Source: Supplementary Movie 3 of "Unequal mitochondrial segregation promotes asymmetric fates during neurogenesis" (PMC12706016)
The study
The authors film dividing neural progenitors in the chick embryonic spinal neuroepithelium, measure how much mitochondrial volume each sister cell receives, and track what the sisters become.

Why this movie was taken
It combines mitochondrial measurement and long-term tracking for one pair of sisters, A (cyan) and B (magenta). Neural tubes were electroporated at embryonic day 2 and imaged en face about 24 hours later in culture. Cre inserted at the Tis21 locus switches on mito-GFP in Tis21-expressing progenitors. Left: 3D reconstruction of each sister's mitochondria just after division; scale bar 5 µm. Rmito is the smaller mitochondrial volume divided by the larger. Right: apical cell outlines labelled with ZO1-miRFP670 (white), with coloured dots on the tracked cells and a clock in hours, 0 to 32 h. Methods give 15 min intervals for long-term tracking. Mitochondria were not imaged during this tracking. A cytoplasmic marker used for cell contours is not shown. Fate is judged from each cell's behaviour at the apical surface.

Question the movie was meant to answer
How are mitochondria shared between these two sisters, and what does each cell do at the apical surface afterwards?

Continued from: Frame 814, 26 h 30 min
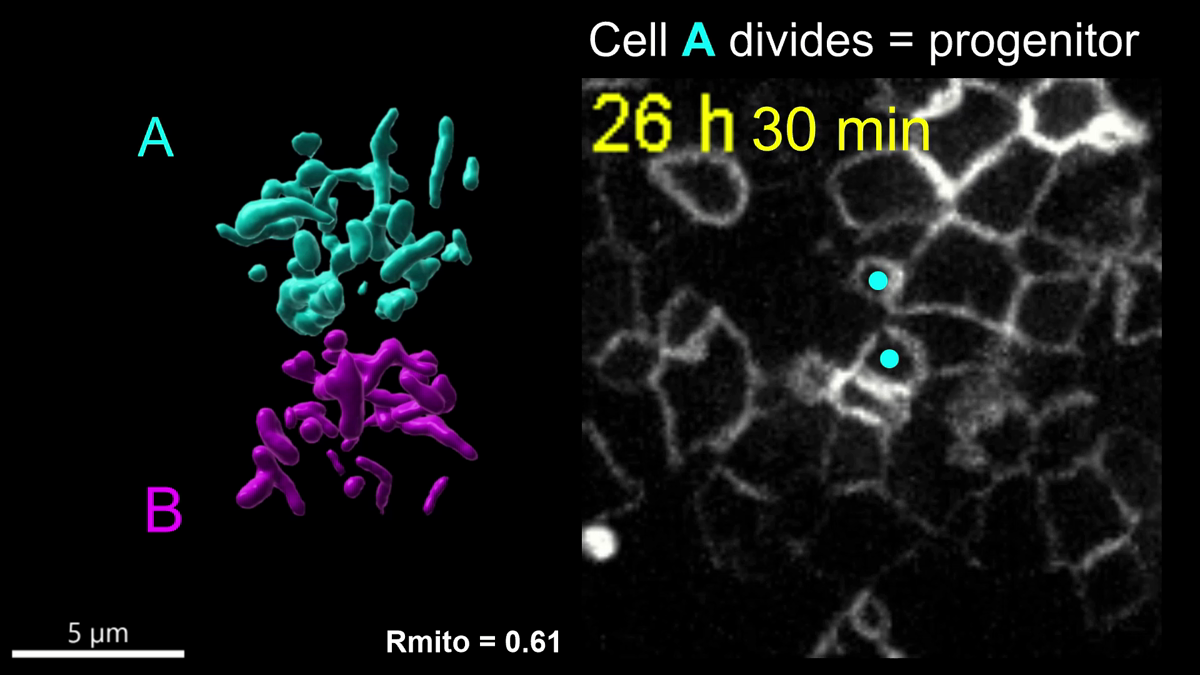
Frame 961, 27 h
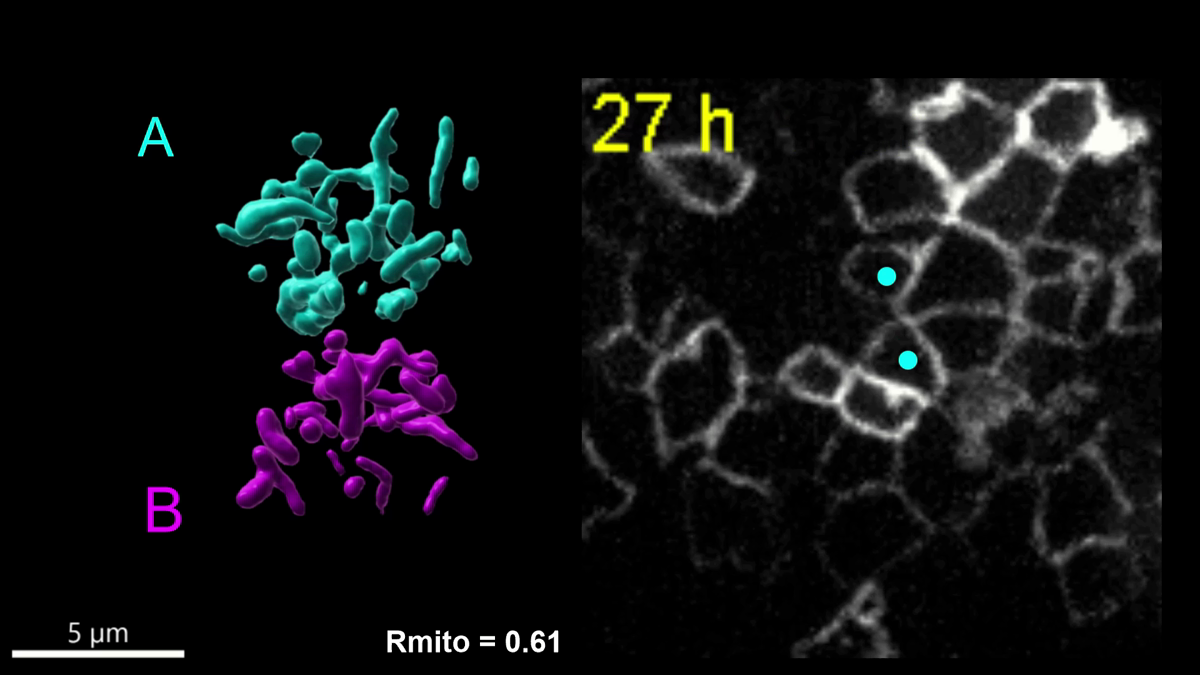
A's two daughters are leaving mitosis and opening their own faces at the lumen, repeating what A and B did after their birth. Between 26 h 30 min and 27 h, the daughter farther from the former flanking cell grows from a tiny, thick ring to a teardrop-shaped face. Its sister goes from rounded to more angular, with thinner, clearer borders. Their areas are now much closer, so the size difference at 26 h 30 min was probably early re-expansion at different rates, not a sign of fate.

The daughters now converge at a vertex where the neighbours' border ends, rather than sharing a visible long contact as A and B did. Neighbours drawn in at the furrow probably still limit their new interface.

The flanking cell's presumed daughters open in step with them: the slit becomes a broad four-sided face and the hazy ring beside it becomes a clear polygon, each gaining most or all of its area again. They share a strong ZO1 border and keep the bright outlines of the cell they replaced, which supports a sister relationship. Post-mitotic re-expansion therefore explains their change better than release from compression by A, though a flatter or better-focused surface may contribute.

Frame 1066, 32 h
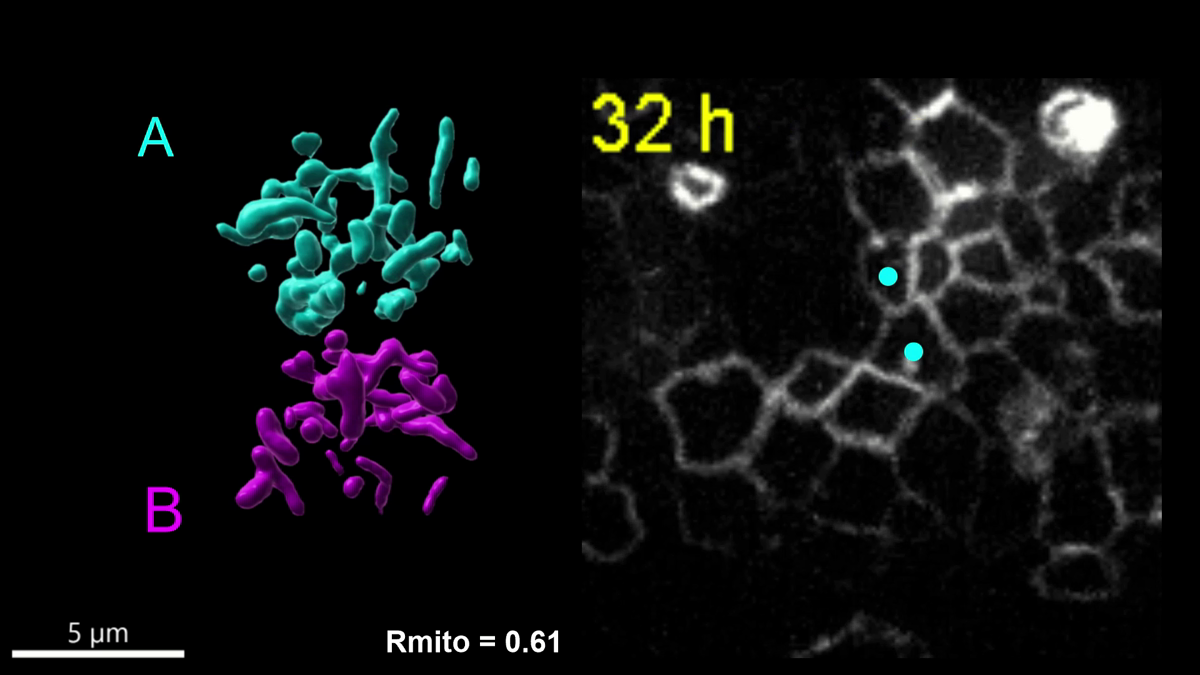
A's two daughters both stay at the lumen through 32 h, but their apical faces diverge in size along the way. At first both enlarge: by 28 h 30 min the daughter farther from the former flanking cell is about as large as its sister. It then loses roughly 40% by 29 h 15 min and stays small and rounded, becoming narrow by 32 h, while its sister grows into a tall polygon by 29 h and remains open. They still meet at a short contact. Daughter fate cannot be read yet: B did not begin sustained constriction until about 14 h after birth, and these cells are under 6 h old.

Crowding probably contributes to the smaller face, because its loss of area coincides with changes beside it. The large neighbour there crumples and is replaced by small faces around 29 h, and another nearby polygon gives way to smaller ones by 31 h 15 min. Both probably divided, though surface folding obscures cytokinesis. The two cells that replaced the flanking cell also both remain open at the lumen. A distant unmarked cell meanwhile shrinks from a broad oval to a small ZO1-rich ring, the early course B took.

B never reappears at the lumen, so its exit was lasting. The pair remains one neuron and one progenitor, with the larger mitochondrial share apparently in the progenitor.

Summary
Neural progenitors in this epithelium divide at the lumen, and each daughter starts with a small apical face bounded by ZO1-rich junctions. A progenitor keeps that face and divides again; a future neuron closes it and detaches. At 0 h the sisters hold separate, unequal sets of mitochondria. Both faces reopen by 1 h, then fluctuate for hours as neighbours rearrange, so early size does not predict fate. B even enlarges at 10 h 15 min. From about 14 h B constricts at nearly every step, its opening essentially closed by about 20 h 15 min, probably through actomyosin tension, which is needed for such constriction in chick (PMC5653239) but is not labelled here. A ZO1-dense tip persists to 24 h 30 min, breaks up at 24 h 45 min and is gone by 25 h, its neighbours' junctions meeting where it was. A keeps an open face, enlarges and rounds by 26 h and is replaced by two daughters by 26 h 15 min; the flanking cell apparently divides in the same step. A's daughters both remain at the lumen at 32 h, with unequal faces and fates still unknown.

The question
The movie answers this partly overall, but clearly for behaviour. The 0 h reconstruction and Rmito of 0.61 show unequal sharing, the smaller set having about 60% of the larger's volume. A's set looks larger, but separate volumes are not given. B constricts between about 14 and 20 h, persists as a nearly closed tip at the arrow (22 h 45 min to 24 h 30 min) and is absent at 25 h, so it is scored as a neuron without a marker. A stays open and divides between 26 h and 26 h 15 min, so it is a progenitor. The larger share apparently goes with progenitor fate. The paper's matching movies of a pair of progenitors and a pair of neurons show nearer-equal sharing (0.91 and 0.97), which fits, but these are single pairs, with mitochondria measured only at birth, and cannot show cause.

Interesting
First, B kept a ZO1-dense tip for about four and a half hours after its opening closed, then lost it in under half an hour. Closure and release may therefore be separate steps, as suggested by chick neurons that shrink their apical surface first and lower N-cadherin later (PMC5945229). In the paper's pair of neurons, tips also persist for hours. I am fairly confident of the delay, less of its mechanism. Imaging myosin, N-cadherin and membrane together, then inhibiting myosin after closure, would test it.

Second, an unmarked cell tightened to a ZO1-dense blob by 21 h 45 min, reopened by 23 h 15 min and tightened again. Constriction may be reversible before commitment, although tilt could mimic this; confidence is moderate. Full z-stacks with a neuronal reporter would help.

Third, the flanking cell seems to have divided within the same 15 min as A: one outline blurred, then two ZO1-rich cells filled its place and reopened together. Adjacent mitoses may be chance or may influence each other mechanically, and meanwhile A's daughters met only at a vertex or short contact, as if neighbours intruded at the furrow. I am fairly confident of the second division, not of any coupling; a chromatin label with faster imaging would test both.

